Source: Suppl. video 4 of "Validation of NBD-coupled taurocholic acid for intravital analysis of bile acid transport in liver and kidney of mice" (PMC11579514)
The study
The authors attach a small fluorophore (NBD) to the bile acid taurocholic acid, giving 3β-NBD-TCA, and test it as a probe of bile acid transport in cultured cells and, by intravital two-photon microscopy, in the liver and kidney of anaesthetised mice in which particular bile acid carriers are deleted or inhibited.

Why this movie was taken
It shows the liver of a male mOatp1a/1b cluster knockout mouse given the Ntcp inhibitor Myrcludex B (5 mg/kg, intravenously) 30 min before imaging; a companion movie shows the same genotype without inhibitor. Green is 3β-NBD-TCA, injected into the tail vein as a 50 µg bolus a few seconds after recording starts. Red is TMRE, a mitochondrial membrane potential marker; blue is Hoechst 33258, marking nuclei. Both were injected about 15 min before recording. The compartments analysed in liver are bile canaliculi, hepatocytes and sinusoids (blood). Single panel; the printed clock runs from 0.0 to 102.6 min. Scale bar 50 µm.

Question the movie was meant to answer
How is the fluorescent bile acid distributed among the liver compartments over time under these conditions?

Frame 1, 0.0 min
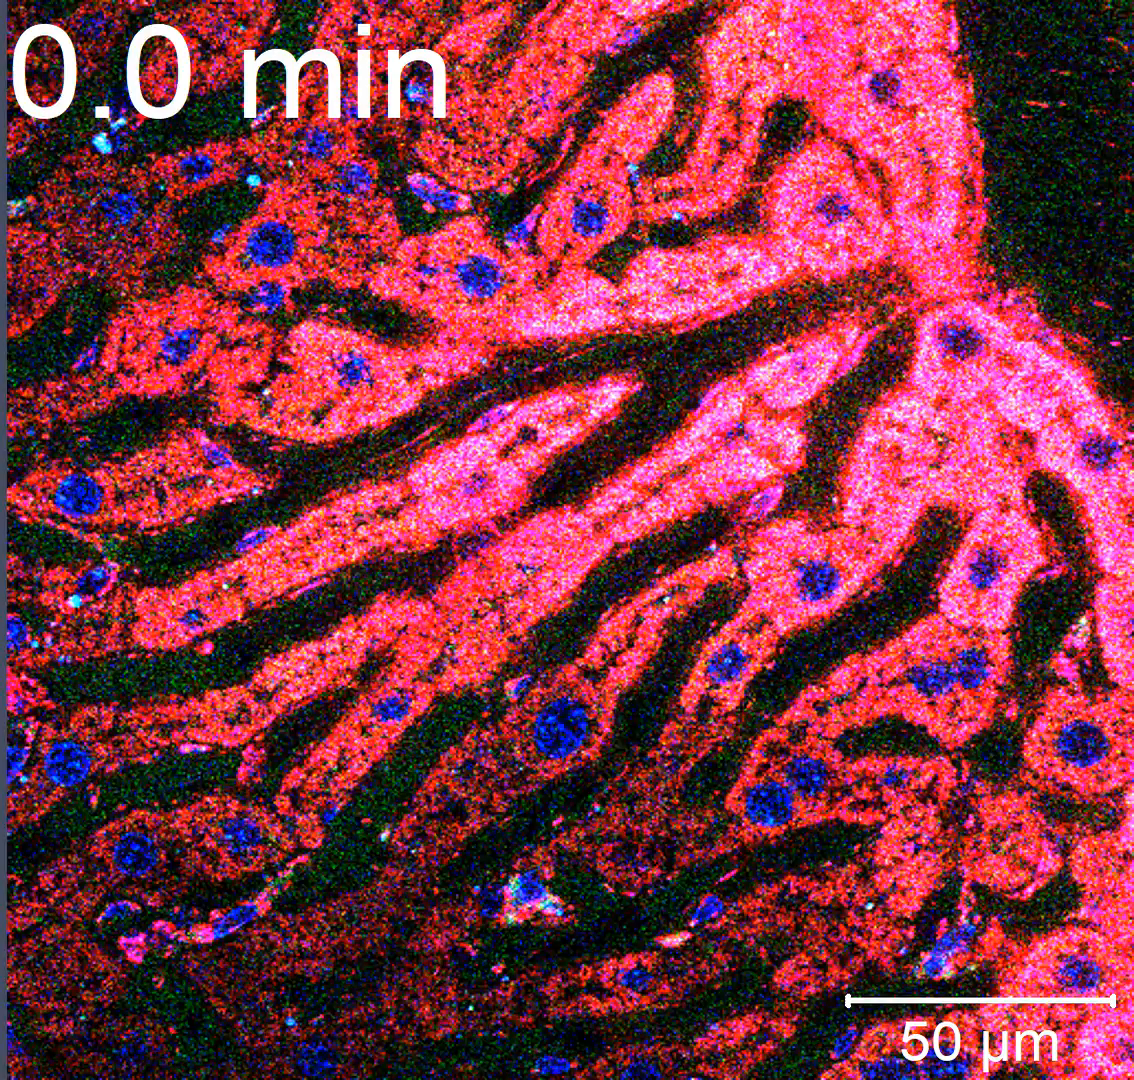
These plates of hepatocytes sit between blood-filled sinusoids that connect with a large vessel, and they are at baseline, before the bile acid has arrived. The sinusoids and vessel are dark; the faint background in the probe channel comes mostly from TMRE-rich cytoplasm, and no canalicular network stands out. TMRE fills the hepatocyte cytoplasm, so the mitochondria are polarised and the cells look viable. Hoechst marks round hepatocyte nuclei, some paired in one cell, and small, elongated nuclei along sinusoid walls, probably endothelial or other non-parenchymal cells. TMRE is clearly stronger beside the vessel. In other mouse livers periportal hepatocytes take up more TMRE than pericentral ones (PMC8166722, PMC10902380), so this is probably a portal venule feeding the sinusoids, though no bile duct or zonal marker confirms it.

Normally, conjugated bile acids cross the fenestrated endothelium, enter hepatocytes across the sinusoidal membrane, mainly by sodium-dependent Ntcp with a contribution from Oatps, and are pumped into canaliculi, chiefly by Bsep. Here the Oatp1a/1b cluster is deleted and Myrcludex B should block Ntcp. The bolus therefore tests whether 3β-NBD-TCA stays in sinusoidal blood or still reaches hepatocytes and bile. Residual Ntcp activity or another carrier could let it through. The few bright specks near sinusoids precede any visible probe, so they are probably autofluorescent material in non-parenchymal cells.

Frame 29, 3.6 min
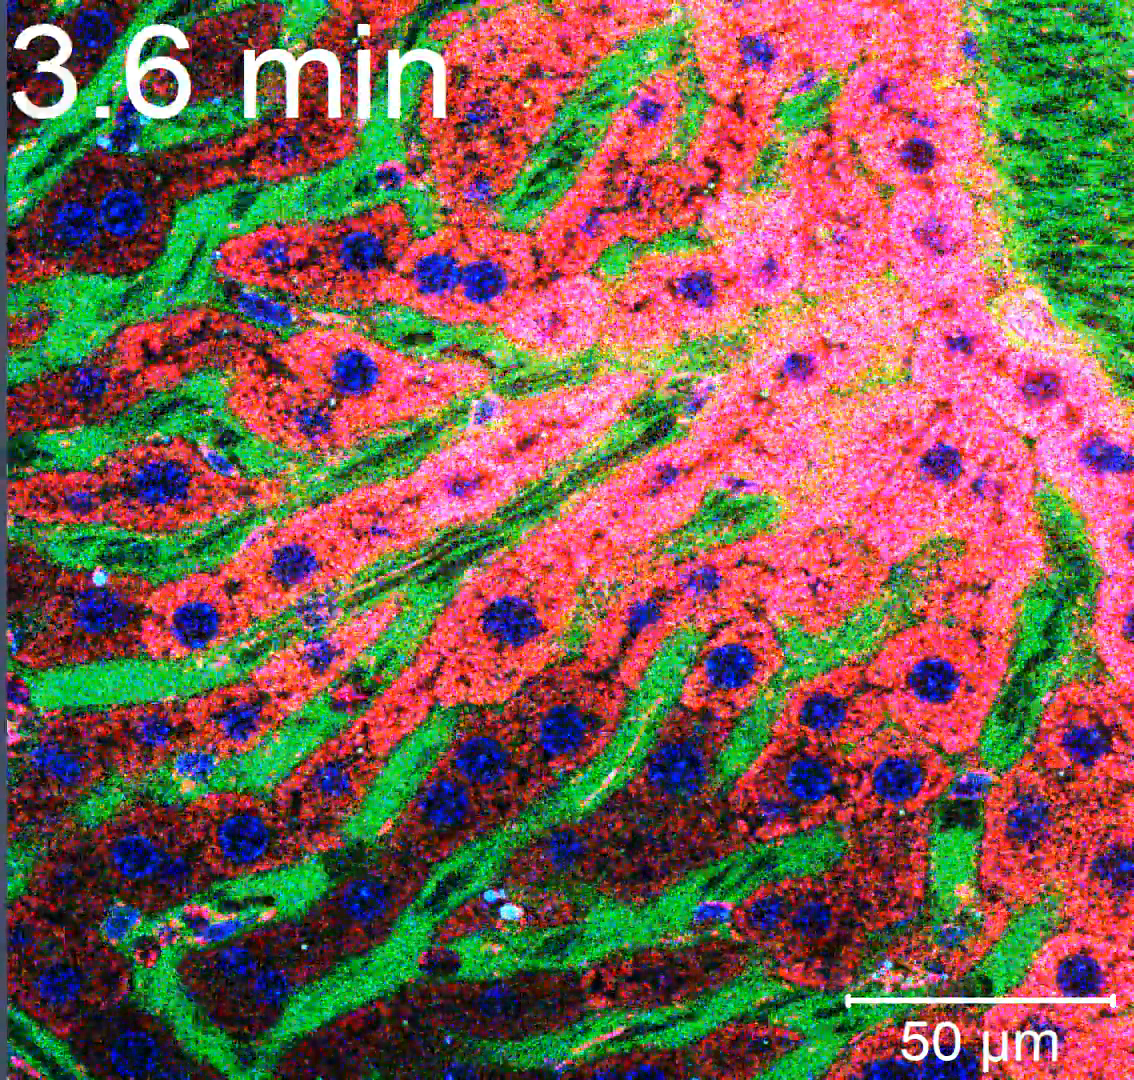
The bile acid has reached the liver and is staying in the blood. At about 0.4 min 3β-NBD-TCA enters the large vessel and nearby sinusoids almost together, and it is still strong there at 3.6 min. In two slowly perfused sinusoids the labelled front can be followed: it moves away from the vessel into the TMRE-poor zone between about 0.4 and 1.0 min, and the last distant segments are bright by 2.0 min. Outward filling fits a portal venule supplying these sinusoids. Dark streaks within the labelled plasma are most likely passing red cells, which exclude the probe.

Hepatocytes show no clear probe accumulation beyond haze from adjoining plasma, and no canalicular network lights up. In the paper's companion movies of wild-type mice given Myrcludex B and of knockouts without it, hepatocytes are already strongly labelled by 3.4–3.7 min, so this retention fits a combined block at the sinusoidal membrane. Without uptake, the canalicular pump has little substrate. Mixed probe and TMRE signal along sinusoid edges near the vessel could be probe in the space of Disse or optical overlap. By 3.6 min different nuclei are in view, so the plane has shifted and TMRE differences cannot be read as depolarisation.

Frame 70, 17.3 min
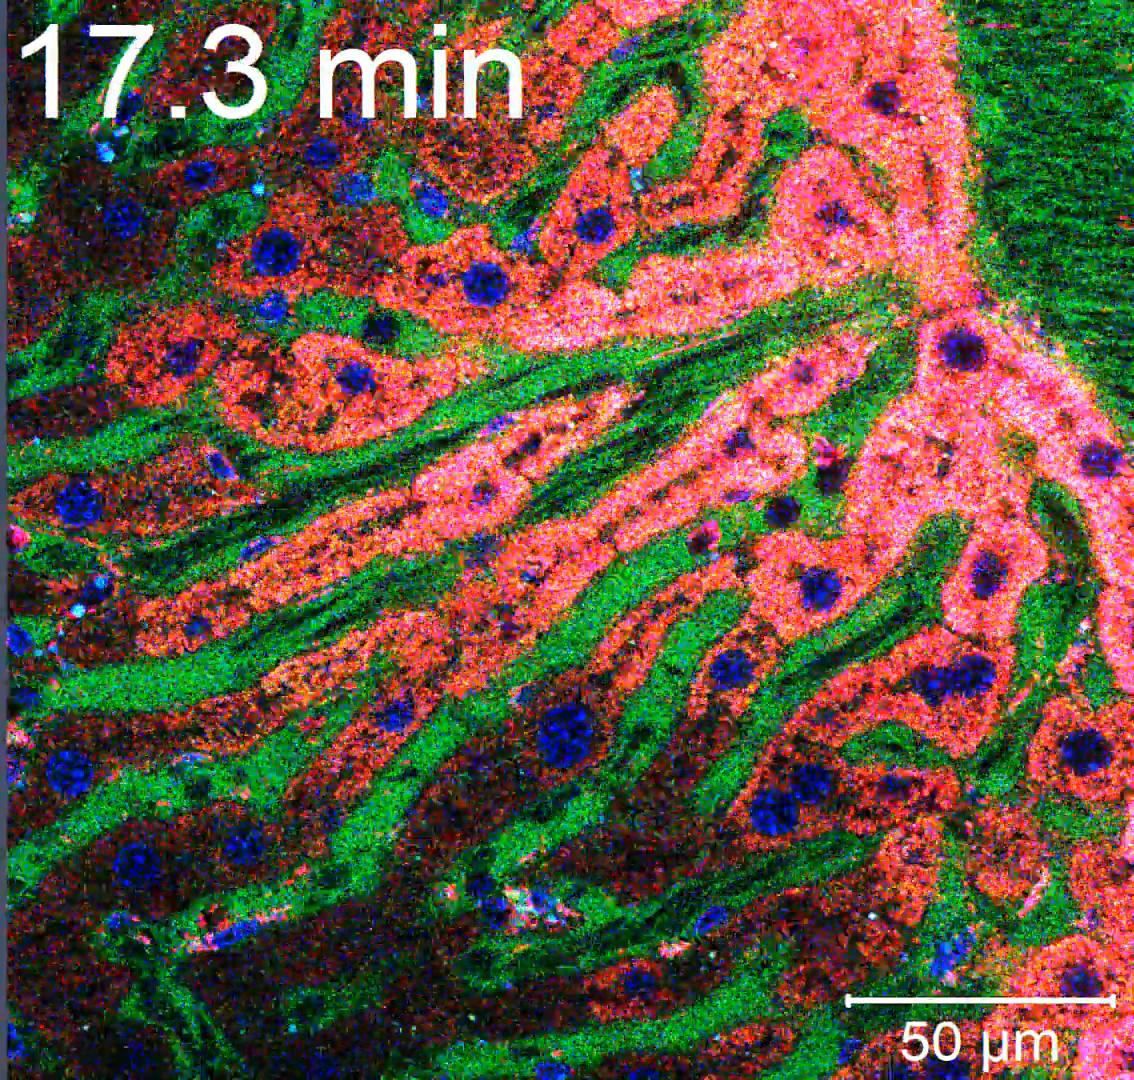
The bile acid is still mostly in the blood at 17.3 min, but hepatocytes now seem to be taking up a little of it. 3β-NBD-TCA remains clear in flowing sinusoids and the large vessel, though about a third of its early plasma signal has gone. Meanwhile the cytoplasm of TMRE-rich hepatocytes near the vessel gains a weak, diffuse probe signal. The gain is present in the probe channel itself and at matched depth, while TMRE is falling, so neither refocusing nor TMRE spill-over explains it. Residual Ntcp activity, another carrier or slow diffusion could admit the probe.

TMRE drops by half or more in hepatocytes far from the vessel but little beside it. Companion mice that take up the probe also lose TMRE, so this looks like general dye loss or fading rather than a result of the block.

No bright canalicular network appears, so any entry is too slow, or export too small, to build up visible bile signal. Loss from blood could reflect renal clearance or distribution elsewhere. Several round cells that exclude the probe sit in a sinusoid near the vessel at 17.3 min, probably leukocytes; one view cannot show whether they have adhered.

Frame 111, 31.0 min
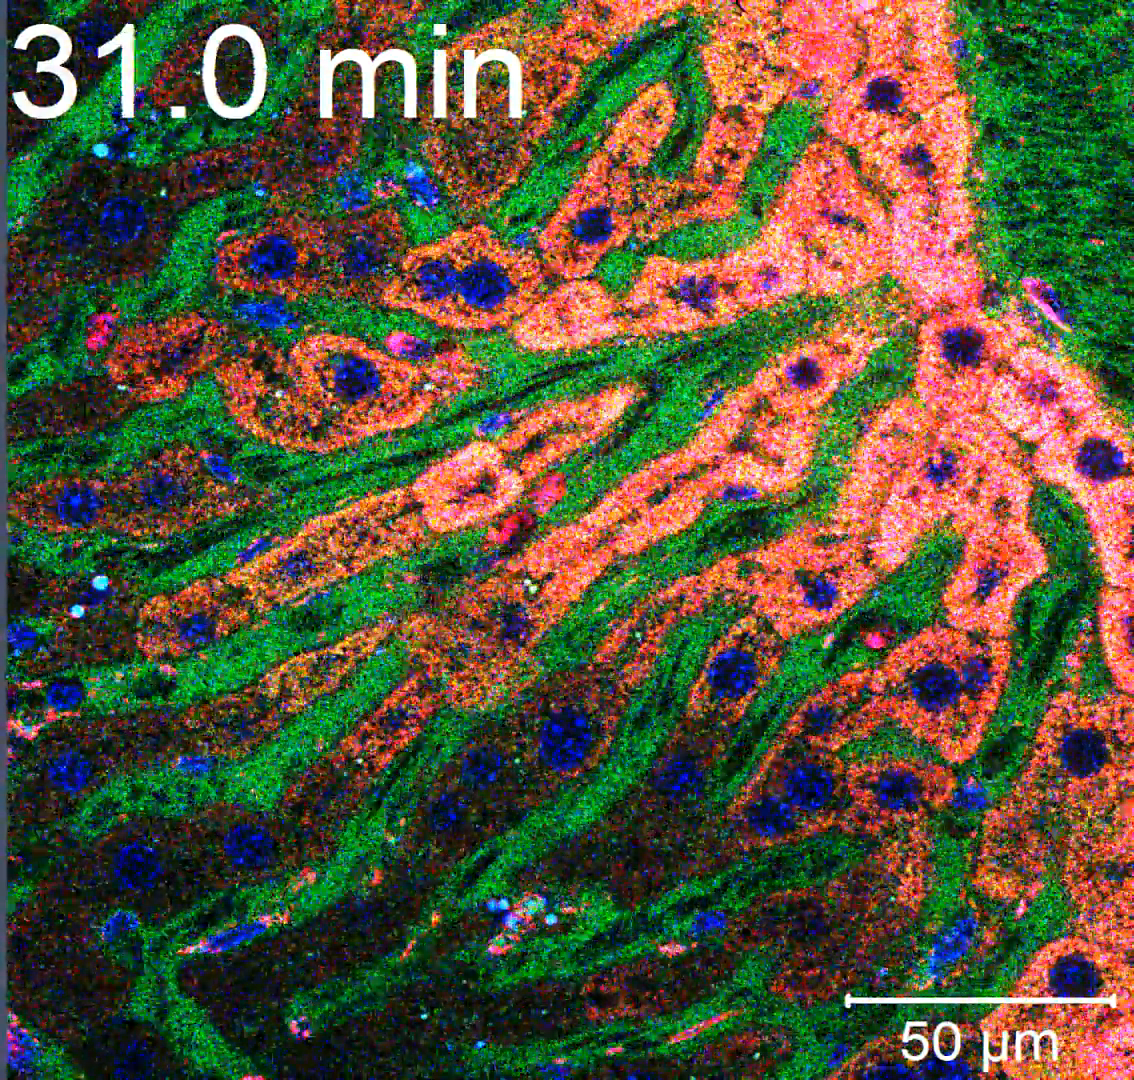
Plasma still carries much of the bile acid at half an hour, and slow entry into hepatocytes continues. Plasma in the sinusoids and large vessel remains labelled, a little fainter than at 17.3 min, while the cytoplasm of TMRE-rich hepatocytes near the vessel keeps gaining probe; plates further out gain much less. The gain is steady, without a burst, as expected of residual carrier activity or passive entry. Their nuclei do not brighten with the cytoplasm, so this is not a general rise in background, and falling TMRE only makes the mixture look stronger. If the vessel is a portal venule, the gaining cells are the ones that meet incoming blood first. No canalicular network has lit up; the few bright puncta within plates could be vesicles, autofluorescent lysosomes or bits of canaliculus.

Sinusoids alternate between streaked and evenly labelled plasma, probably as red-cell traffic shifts between branches, so one segment's brightness is a poor measure of blood level. Most of the round cells near the vessel leave within about a minute of 17.3 min; a TMRE-positive cell is seen at the same bend around 20 min and is gone by 22.0 min. Other TMRE-positive round cells, probably leukocytes, appear in different sinusoids, some apparently pausing for a time.

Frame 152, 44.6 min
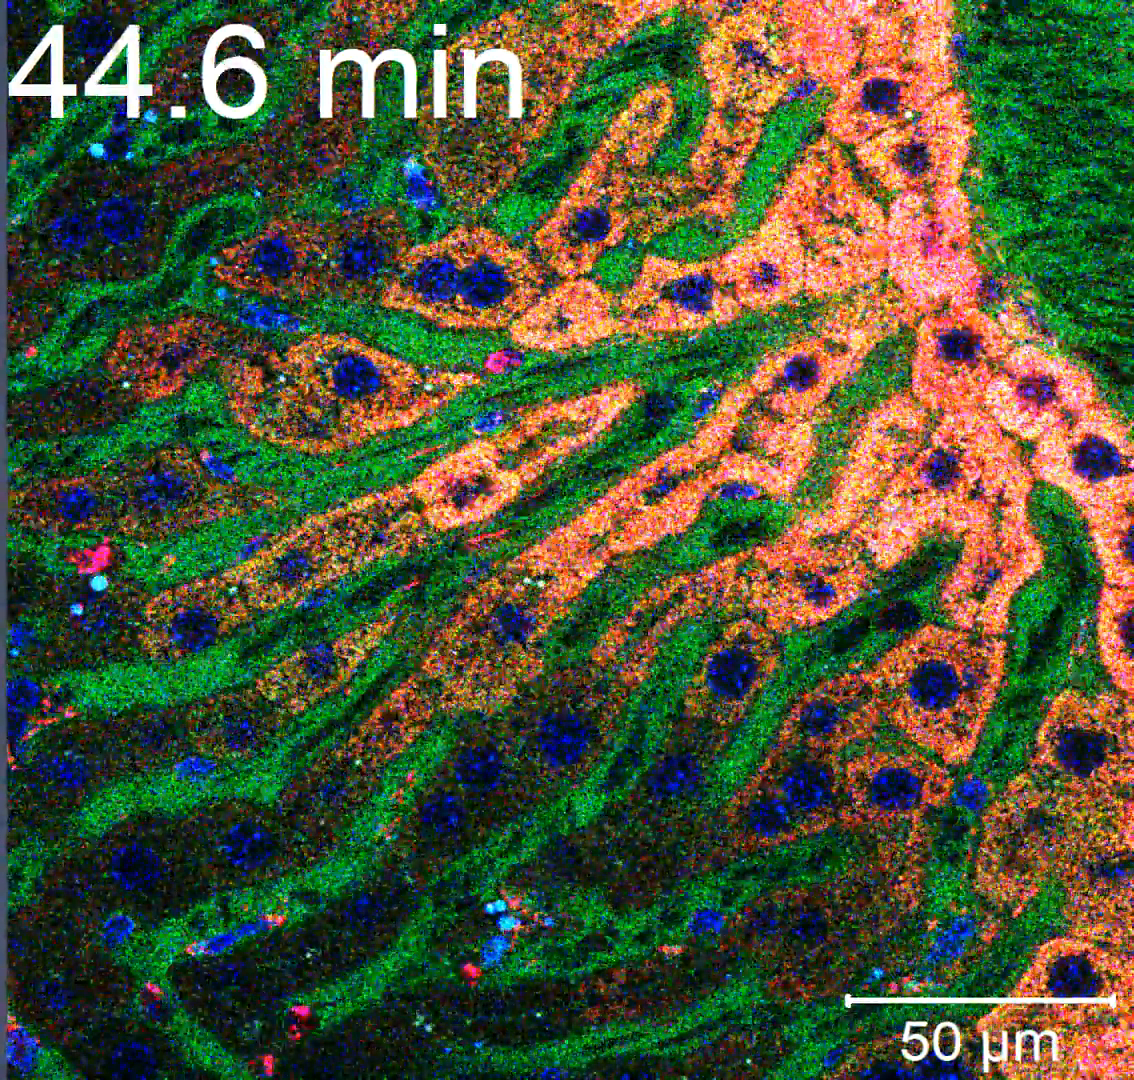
Uptake stays strongly restricted, and slow entry into hepatocytes continues, though the pace is starting to slacken. At 44.6 min 3β-NBD-TCA still labels plasma in the sinusoids and large vessel, slightly dimmer than at 31.0 min. TMRE-rich hepatocytes near the vessel gain a little more probe even as their TMRE falls, which rules out TMRE spill-over as the source. TMRE-poor hepatocytes further from the vessel stay dark beside labelled blood, so a steep blood-to-cell difference persists there. Residual entry therefore seems to differ across the lobule, strongest next to the vessel. Still no canalicular network fills, so biliary export remains below detection.

The final view is at a slightly different depth, bringing other nuclei into focus, so small cell-to-cell changes are unreliable. Two TMRE-positive round cells, probably leukocytes, leave their mid-lobular sinusoid position by 35.6 min. Another site in a neighbouring sinusoid holds a TMRE-positive cell in every view checked from about 40 to 44.6 min, so one paused cell is more likely than successive arrivals.

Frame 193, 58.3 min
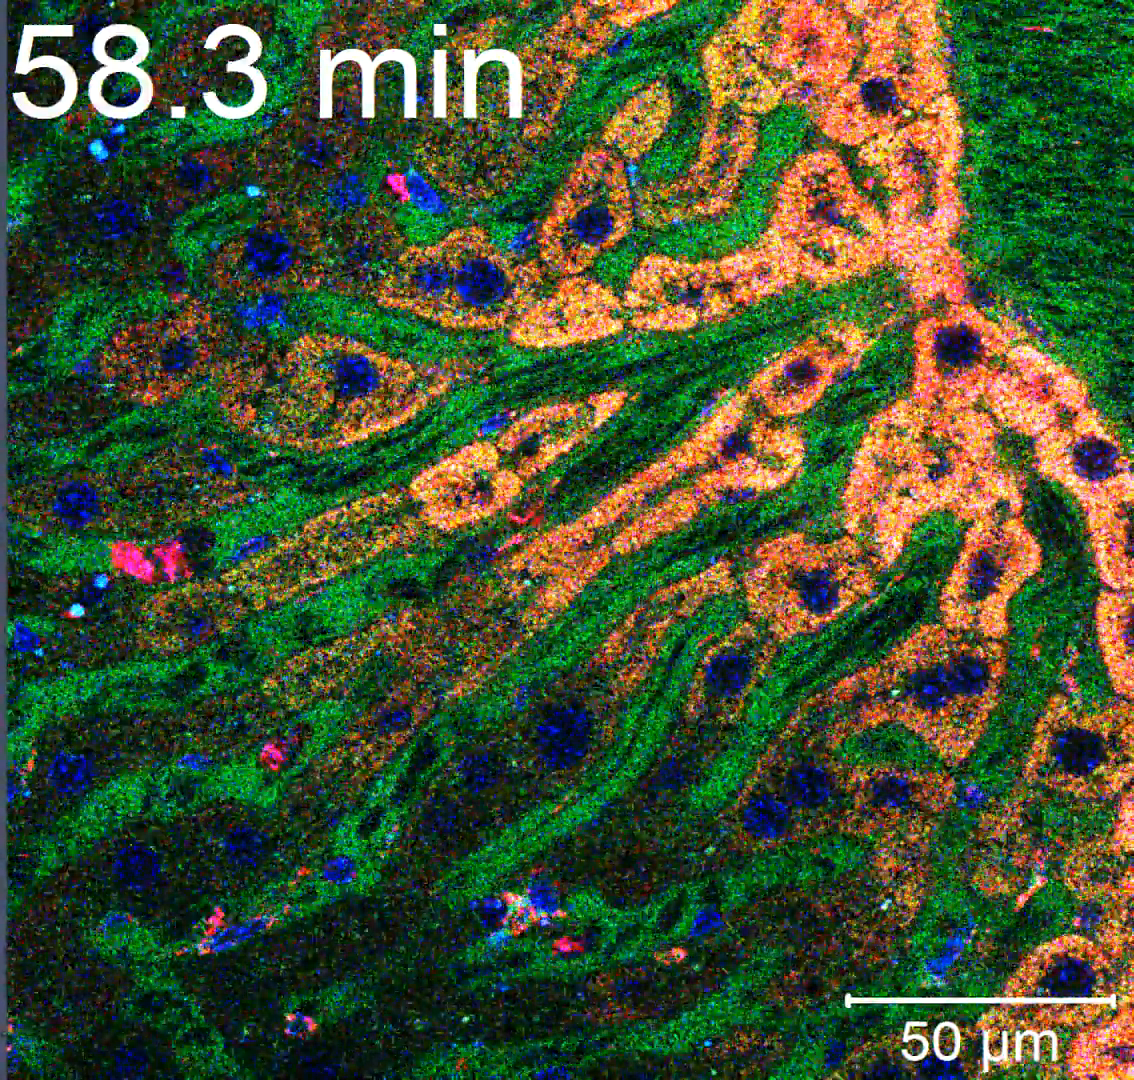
Nearly an hour after injection, uptake remains strongly restricted, and exchange between blood and cells seems to be levelling off. Blood 3β-NBD-TCA is somewhat dimmer than at 44.6 min, yet remains clearly above the TMRE-poor hepatocytes beside it. TMRE-rich hepatocytes near the vessel keep the probe they have gained but add little. The plane shifts early in the interval, and from 49.3 min, when depth is steadier, the change is barely larger than frame-to-frame variation. Falling plasma level would slow entry, and some probe may be leaving again. Dark seams separate many neighbouring hepatocytes near the vessel. Canaliculi would lie along such borders, and in the uninhibited companion movie similar cell borders carry bright canalicular probe, so their darkness here supports negligible biliary export. Continued TMRE retention near the vessel argues against general hepatocyte failure as the cause.

Round TMRE-positive cells, probably leukocytes, keep changing position in the mid-lobular sinusoids, and a small cluster occupies one at 58.3 min. By contrast, a branched TMRE-positive cell with bright inclusions, further from the vessel, holds the position it has had since 0.0 min, suggesting a resident Kupffer cell.

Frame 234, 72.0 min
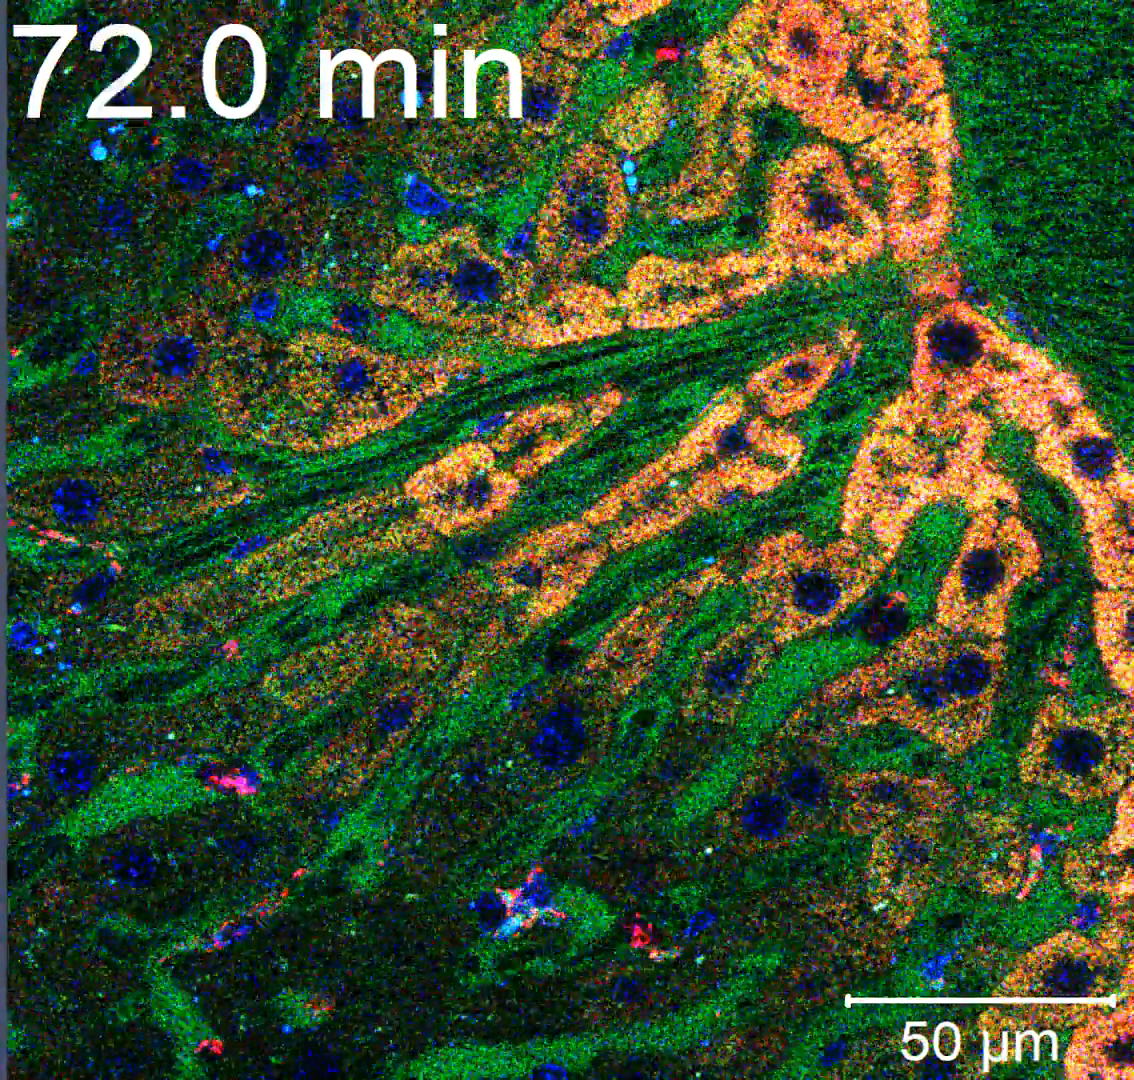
Restricted uptake persists past 70 min, with blood 3β-NBD-TCA only slightly lower. Plasma in the sinusoids and large vessel stays labelled, while TMRE-poor hepatocytes remain darker than the blood beside them. TMRE-rich hepatocytes near the vessel look more mixed because their TMRE is falling; the probe they hold no longer clearly rises. The plane shifts by 63.0 min, so a small change could be missed. No canalicular network fills, so biliary export remains undetectable.

A round, nucleated, probe-excluding cell, probably a leukocyte, occupies a sinusoid near the vessel at 72.0 min. A similar dark body is there from about 67.3 min and shifts only about 9 µm toward the vessel by 72.0 min, so it has slowed or is creeping along the wall. The adjoining segment, streaked by red cells at 58.3 min, now holds evenly labelled plasma. Partial plugging could divert red cells while plasma still enters, though normal traffic shifts could do the same. The branched TMRE-positive cell is still in place, strengthening the Kupffer cell reading, while the mid-lobular round-cell cluster has gone.

